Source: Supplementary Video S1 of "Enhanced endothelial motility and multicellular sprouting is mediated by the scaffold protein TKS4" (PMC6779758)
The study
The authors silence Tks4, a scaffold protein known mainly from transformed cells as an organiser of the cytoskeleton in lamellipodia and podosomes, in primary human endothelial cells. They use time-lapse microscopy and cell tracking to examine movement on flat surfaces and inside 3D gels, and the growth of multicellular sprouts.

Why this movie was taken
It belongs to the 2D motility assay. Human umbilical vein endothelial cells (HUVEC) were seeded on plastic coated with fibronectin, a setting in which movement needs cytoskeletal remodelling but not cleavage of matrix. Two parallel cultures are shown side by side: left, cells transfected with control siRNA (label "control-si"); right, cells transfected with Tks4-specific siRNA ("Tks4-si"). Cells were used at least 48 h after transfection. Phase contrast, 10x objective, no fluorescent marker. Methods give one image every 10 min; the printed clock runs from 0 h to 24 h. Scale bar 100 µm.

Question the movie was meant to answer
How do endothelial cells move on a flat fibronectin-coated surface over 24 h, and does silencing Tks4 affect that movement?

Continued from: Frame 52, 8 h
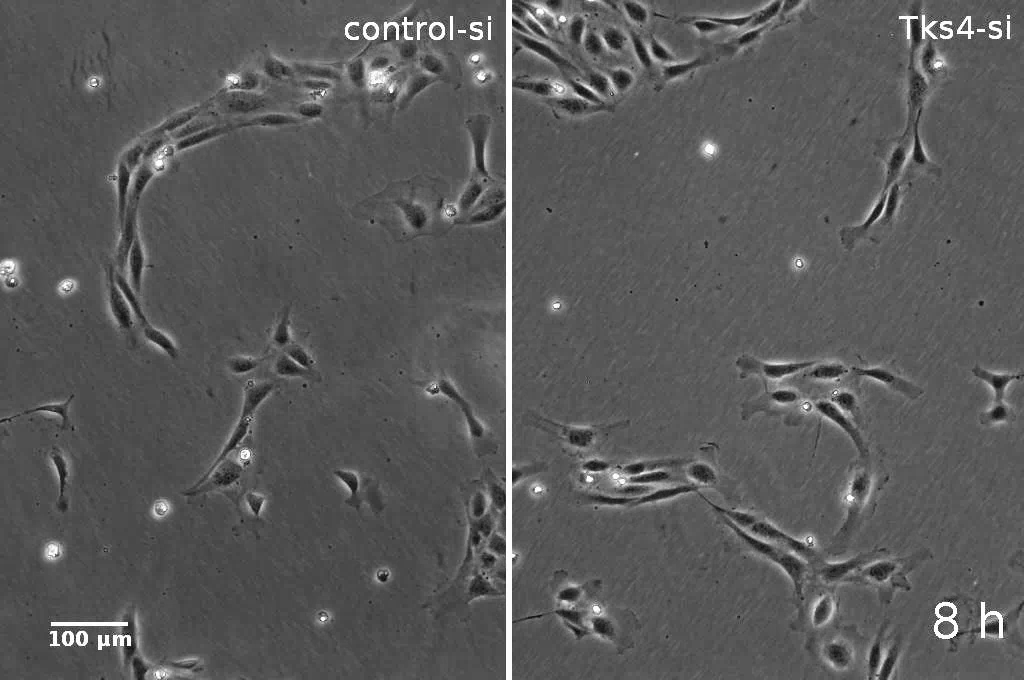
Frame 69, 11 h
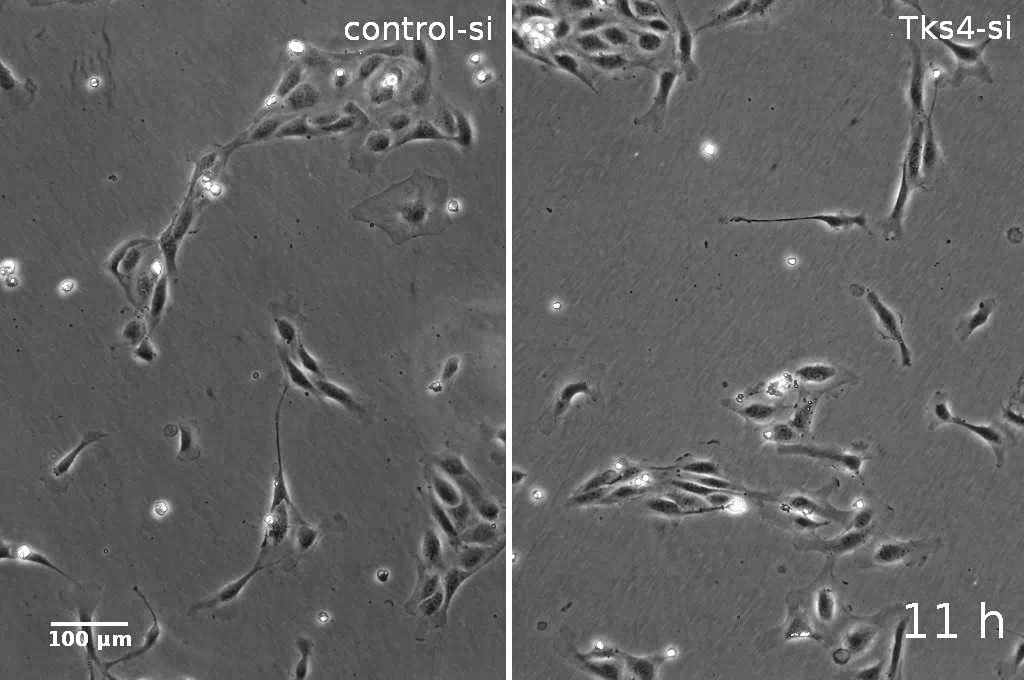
Endothelial cells keep trading partners, and a leading end turns into travel in some cells but not in others. In controls, a cell at the edge of the middle cluster bridges to the upper strand, lets go of the cluster within about an hour, and joins the strand's end. The rest of the strand thins towards single file as its upper cells gather into a broad sheet, probably drawn together by junctions and actomyosin tension. The control cell that drove out a broad front reaches that sheet, and its neighbours follow; the very flat cell they leave behind stays almost in place, suggesting strong adhesion without a dominant rear.

Tks4-silenced cells detach and migrate too. Two leave the right-hand strand together, stretch a thin link between them, then part; one turns back towards the strand trailing a tail over 100 µm long, so its front advances faster than its rear releases. The left cluster and branched chain form a continuous strand, but its loop opens and the strand loosens.

Death accompanies this in both cultures. Two control cells, in the strand at about 9.8 h and in the sheet at about 10.2 h, collapse into bright granular bodies, and bright clumps appear in the central silenced cluster and the long strand at about 11 h.

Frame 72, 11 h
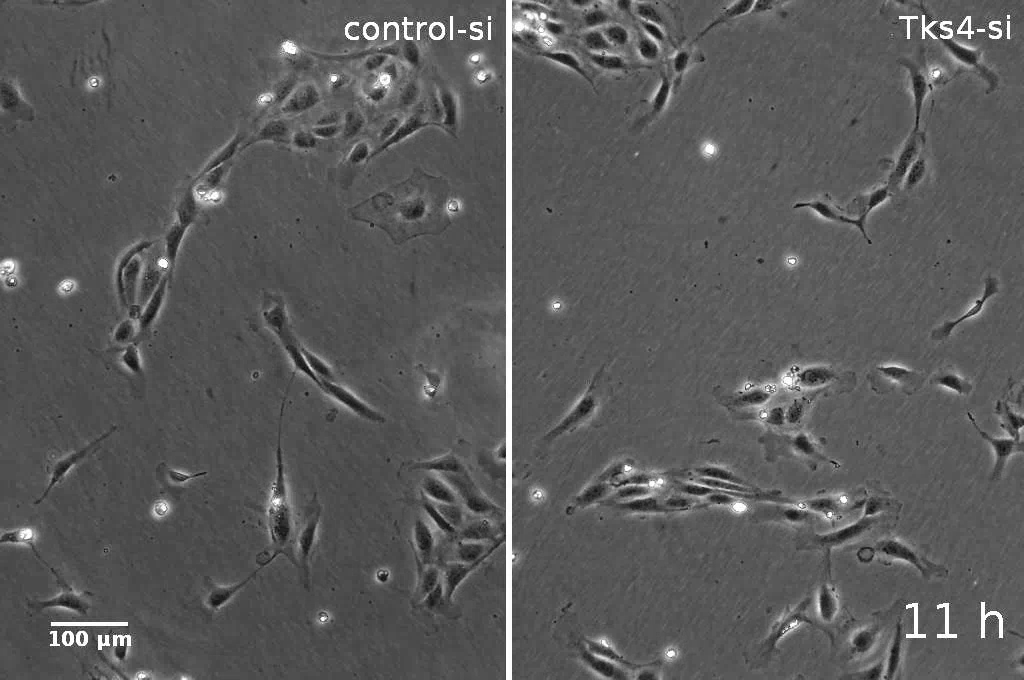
Contact and tension are resetting polarity in several endothelial cells, and fast rear release now turns protrusion into travel. The Tks4-silenced cell trailing the long tail pulls it in within about 20 min and touches the strand it was approaching. Its front then narrows to a thin link while its body thickens toward the former tail, probably contact inhibition of locomotion, though recoil of the tail could contribute.

Other silenced cells also repolarise. A lone spindle draws in one end, fans out the other and moves its body some 75 µm to beside the cluster. The cell under that cluster reverses as its body shifts into its rear lamella and its old front tapers to a tail. The stretched link of a nearby pair breaks, and the freed cell shortens and moves away.

Controls mostly lengthen: the small group of four slides into line behind a fan, while its long tether to the lower group persists. Rear release is thus clearly not blocked by silencing, but these examples cannot rank speed.

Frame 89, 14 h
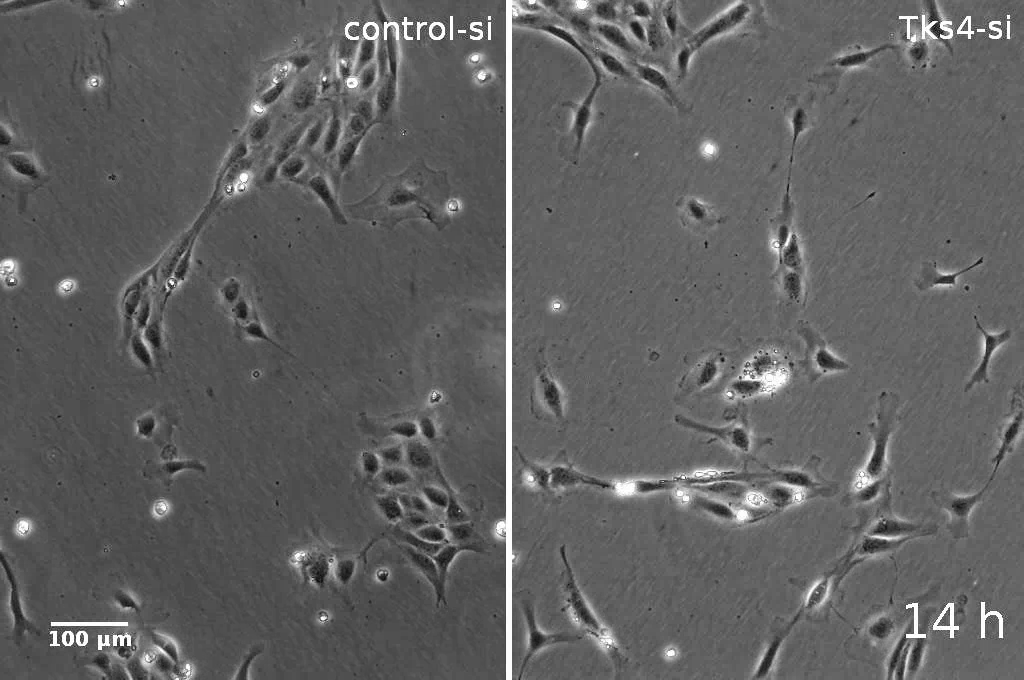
Endothelial cells in both cultures are regrouping by stretching links until they hold or break. The Tks4-silenced right-hand strand draws out a long link, parts from the cells above, gathers up and then re-extends behind the cell now at its top. An arm growing from the upper silenced island sheds its tip cell. The cell below the central cluster plants a broad lamella on the long strand, then largely withdraws it. That strand lengthens toward an incoming cell, narrows and loses the fan-bearing cell at its other end.

In controls, the four-cell row loses its long tether early. Its leading cell reaches the lower-right island and separates from the three left behind, while the island becomes more compact, probably through junctions and contraction.

A spindle in the silenced strand turns granular, then beaded and bright, resembling the earlier control deaths. Bright granules also build up in the silenced cluster, from fragmentation or perhaps debris uptake. Death thus occurs in both cultures, and contact turnover and migration visibly continue after silencing.

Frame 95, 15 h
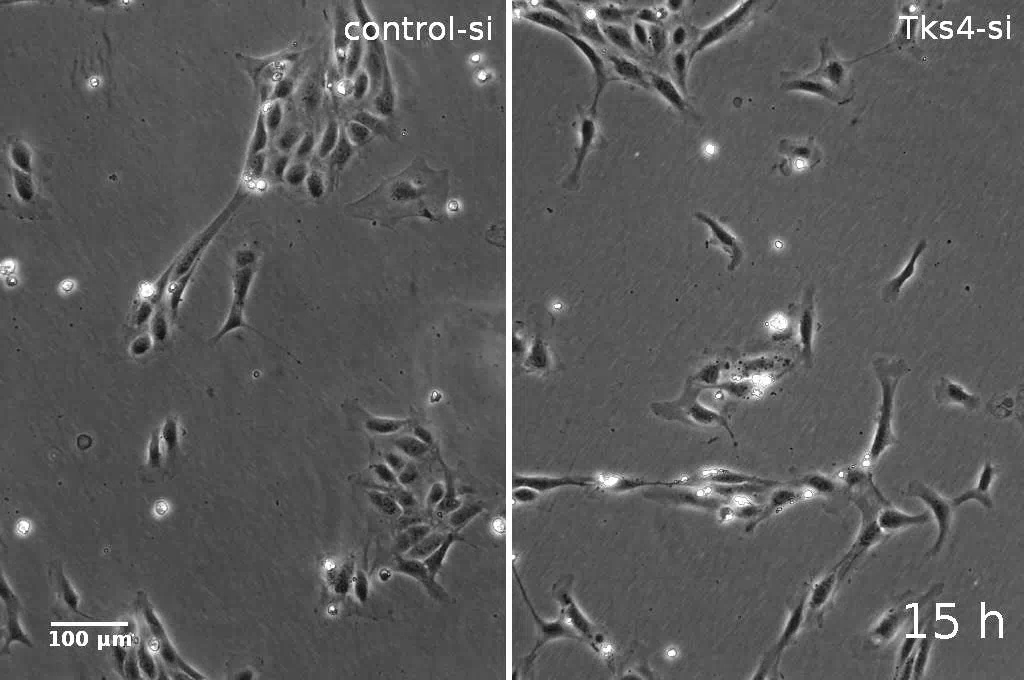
Tension within multicellular strands again decides whether Tks4-silenced endothelial cells stay together. The strand above the central cluster lengthens toward it for about 30 min, then separates within a frame. One cell ends up compact at the top, a phase-bright round body sits at the cluster's edge, and a beaded thread between them is soon gone. Actomyosin recoil probably pulled the strand apart, although the rounded body could also be a dying or mitotic cell.

Other silenced cells switch shape quickly. The three-pointed cell beside the cluster becomes a slim spindle parallel to the strand, a compact lone cell elongates within about 20 min, and the cell below the cluster closes onto it. The long strand now bridges to the lower-right strand, so loss and gain of contacts coincide.

Control cells do the same: two separated cells come to lie side by side, the remaining trio stretches behind its fan, and the sheet draws in an edge cell while another fans outward. Near the end of the control cord a bright granular body appears within about 10 min, probably a dying cell. Strand remodelling is thus not visibly blocked by silencing.

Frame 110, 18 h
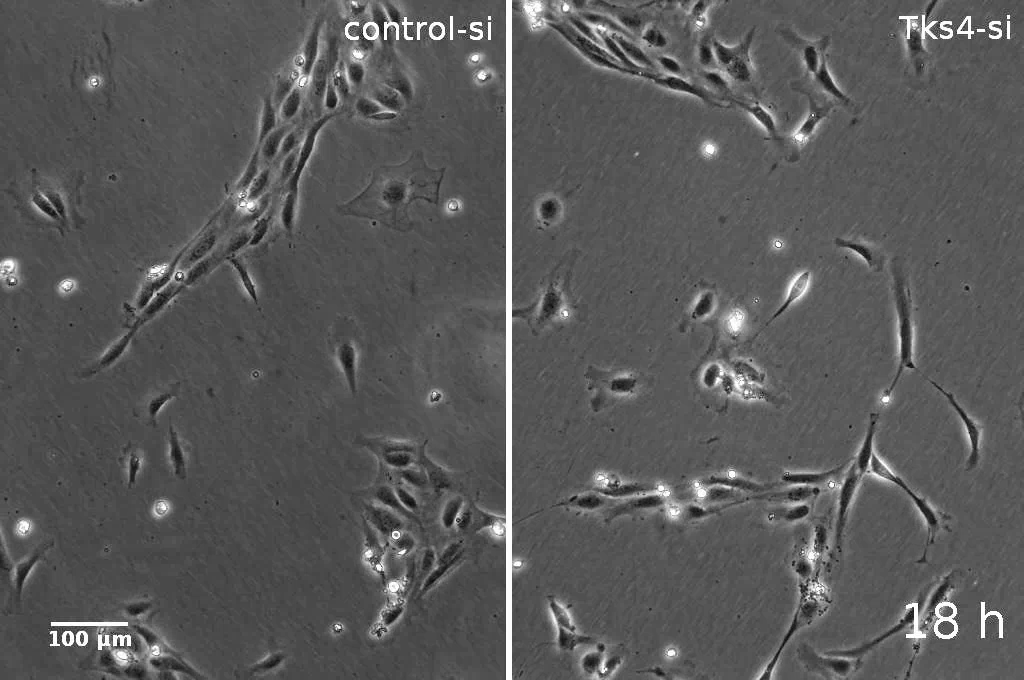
Endothelial cells in both cultures are reshaping groups under tension while edge cells leave, and both lose cells. In controls, the compact sheet draws out into a cord several cells wide, led by a slender tip cell. The trio merges with it, but its former leader stretches a long link, then shortens back to the cord; this suggests junctions held. Another control cell leaves the lower-right island, releases its long tail and ends alone. Two adjacent control cells become three after one rounds up, so division is likely.

Tks4-silenced cells behave similarly. One leaves the central cluster and breaks its link, while the right-hand strand's top cell crawls on behind a lamella, its rear stretched thin. Late on, the long strand's far end retracts from the field edge, probably by adhesion release and recoil. A spindle tethered to the cluster brightens, from contraction or early mitosis.

Death is probable on both sides. In the silenced strand's lower arm a cell turns bright and granular, and speckled neighbours may be taking up debris. In the control island a spindle beads and collapses to a bright body at about 16 h, and a large cell fragments at about 18 h. Migration visibly persists after silencing.

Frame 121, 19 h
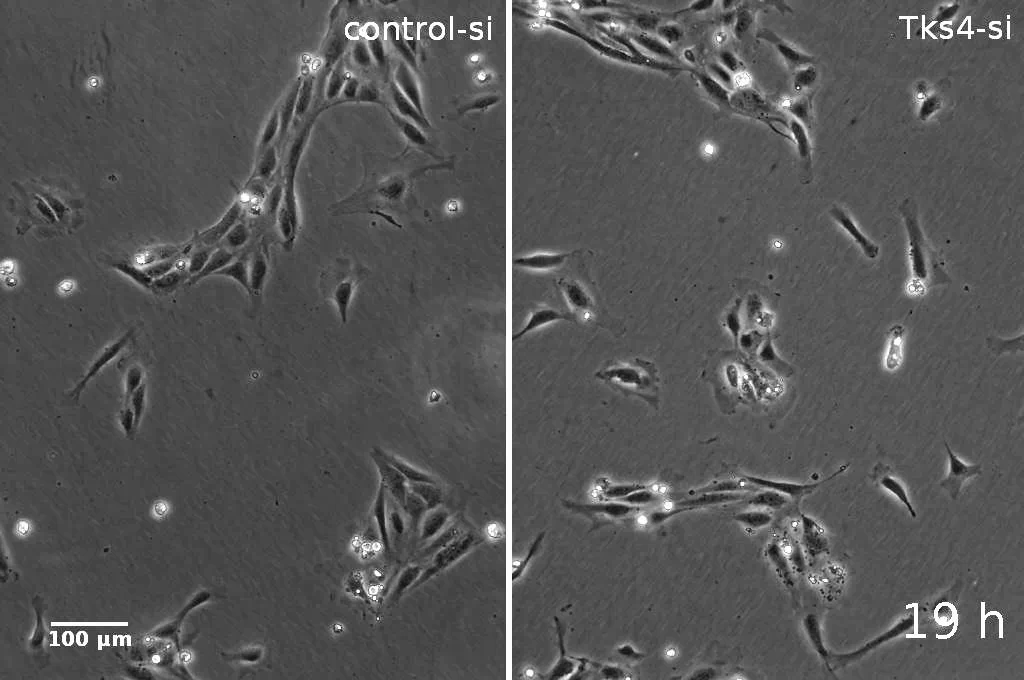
Endothelial cells keep dividing in these loosened groups, while strands pull apart and some of their cells seem to die. In the Tks4-silenced culture, a cell beside the central cluster rounds up, turns phase-bright and is replaced within about an hour by two small, flattened cells, so mitosis is likely. The tethered spindle that had brightened becomes two-lobed, then separates into one cell that leaves and one that stays at the cluster; this favours division over simple contraction.

The right-hand silenced strand breaks up. Its lower-right arm cell separates early, while its upper cell stretches slowly between the pair above and the strand below. Both links end late: within one frame that cell is compact and bright, the nearer cell of the pair is replaced by a bright granular clump, and the strand keeps a tapered remnant. The thinning fits actomyosin tension, but two linked cells turning bright together suggests that cell injury or death, not recoil alone, broke the link.

In controls, the cord's tip cell likewise draws out a thin link and breaks free, while the cord's end shortens and fans outward. Silenced cells can therefore divide, respread and detach, but death, division and grouping will complicate any comparison of speed.

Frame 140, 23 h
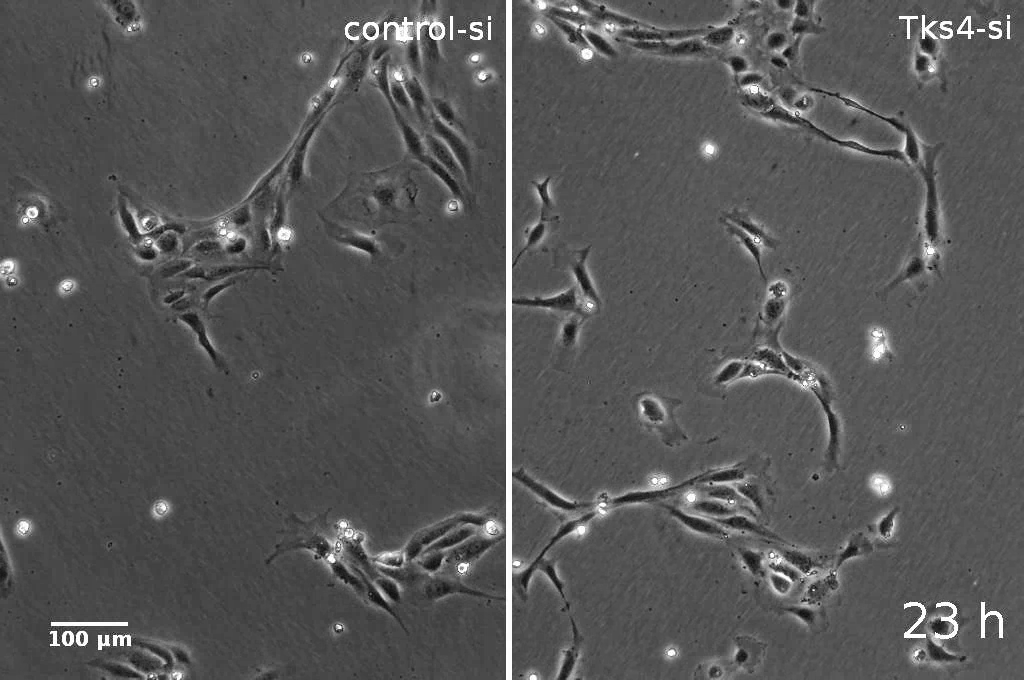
Endothelial cells are now joining more than separating, and tension draws their groups into cords around cell-free gaps. In the Tks4-silenced culture, two arms grow from the upper island and their tips meet by about 22 h, enclosing a loop. The long cell beyond then joins it, while an incoming cell attaches at that cell's far end.

The central silenced cluster loses its broad lamellae and becomes a branched, concave arc: one arm reaches a lone spindle that migrated toward it, and another cell stretches outward. Concave edges suggest actomyosin tension between adhesive anchor points, probably transmitted through junctions. The strand below meets newcomers and relinks with the lower group.

Controls do likewise: an isolated group of four cells, probably five after a division, migrates into the cord's broadened end while its stalk narrows, and a lone cell settles beside the persistently flat one.

The compact, bright silenced cell splits into unequal bright lobes; one stays granular, but a small dark cell spreads from the other by about 22 h, so part of it survives. Controls lose cells too: one of a tight pair collapses at about 20.4 h, and a spindle in the lower-right island beads and collapses by 22 h. Silencing visibly blocks neither migration nor cord assembly.

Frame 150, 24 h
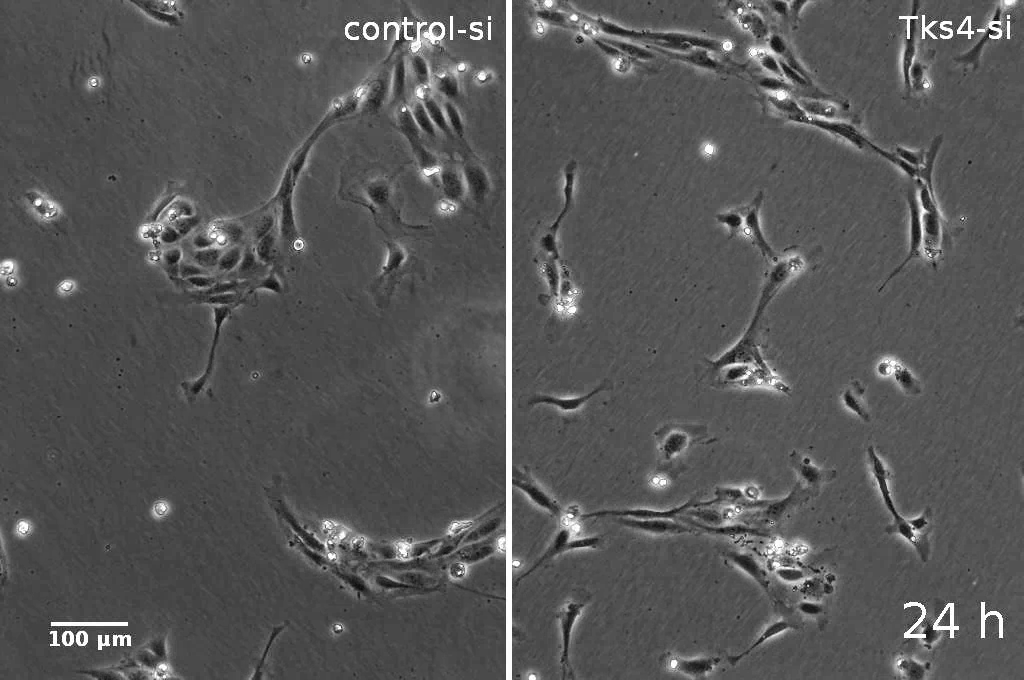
Tension keeps reshaping endothelial cords in both cultures, and some of the new links fail. In Tks4-silenced cells, the long arm of the central arc stretches into two cells joined by thin links. The outer cell separates first and reaches a strand below. The inner one then slips its tether, and the cluster draws into a compact triangle, as expected when a load-bearing link is lost. The upper loop opens as its lower arm lets go, then closes into one cord.

In controls, the cord's end rounds into a compact sheet while its tip cell stretches away on a link that holds. The long-static flat control cell narrows into a branched shape. The lower-right island becomes a smooth concave band.

Cells still die on both sides: bright granules appear abruptly in the silenced lower group, while a control spindle in the upper group beads along its length and collapses within about 20 min, and bright clumps form in the control band. The small cell beside the silenced bright clump stays attached. By 24 h both cultures still migrate and exchange contacts; this supports no gross 2D motility defect.

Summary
HUVEC crawl on fibronectin by coupling protrusion at one end to adhesion release and contraction at the other, while contacts with neighbours, probably cadherin junctions, transmit tension. At 0 h both cultures are spread and sparse, as single cells and small islands. In the first 3 h fronts compete, fail and reverse until some cells settle on an axis; one Tks4-silenced spindle crosses about 100 µm.

By 7 h cells have aligned end to end into long strands in both cultures. Links then stretch, snap or re-form. Both cultures turn over throughout: cells divide (a control at just under 2 h; silenced cells at about 2.7, 5.5 and 7 h, and others later), and cells collapse into bright, granular clumps (a control at about 2 h, a silenced cell at about 4.7 h, then repeatedly on both sides). By 15 h control cells have gathered into a sheet with a stretched cord, and silenced cells into an island, thin strands and a cluster. By 24 h both form cords with concave margins around open substrate, consistent with actomyosin tension, yet individual cells still leave.

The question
Endothelial cells migrate on this surface by intermittent crawling: they polarise, reverse, travel alone or in strands, and exchange partners. Tks4-silenced cells do all of this throughout. Tracked cell bodies move a median of about 20 µm net per hour in the control field and about 22 µm in the silenced field; halving the true speed would have lowered this value to about 14 µm. Silencing therefore causes no visible slowing here. This contrasts with HeLa cells, where Tks4 loss impairs spreading on fibronectin and growth-factor-induced lamellipodia (PMC3160312).

The movie answers the question only partly. It shows one field per condition, cell density differs, cells enter and leave, and knockdown cannot be seen, so residual Tks4 is possible. The small excess in the silenced field is not evidence of faster movement; that needs replicates. The movie says nothing about 3D movement, where matrix cleavage matters.

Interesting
First, control cells look more sheet-like and silenced cells more strand-like, but cohesion is not visibly weaker after silencing. Cells without a neighbour within 45 µm fall from about 31% to 4% in controls and from about 20% to 6% in silenced cells. Group shape may simply follow density and chance. Replicate fields at matched density, contact-lifetime measurements and VE-cadherin staining would test this.

Second, links thin slowly and then snap with recoil, most clearly in the silenced arm at about 7 h. I am fairly confident that strands carry tension, less so that myosin generates it. Some breaks, such as the silenced strand at 19 to 20 h, coincide with cells turning bright, so death can also cut a strand. Laser cutting, traction microscopy and blebbistatin would separate these.

Third, about ten cells per field collapse into bright granules, often while elongated inside a group, and speckled neighbours follow. Endothelial cells are known to engulf apoptotic cells (PMC5712531), but uptake is not shown here. Death is similarly common in both cultures, so it may reflect transfection or culture stress rather than Tks4 loss. Caspase-3/7 reporters, pH-sensitive labelling of dying cells and an untransfected control would test this.

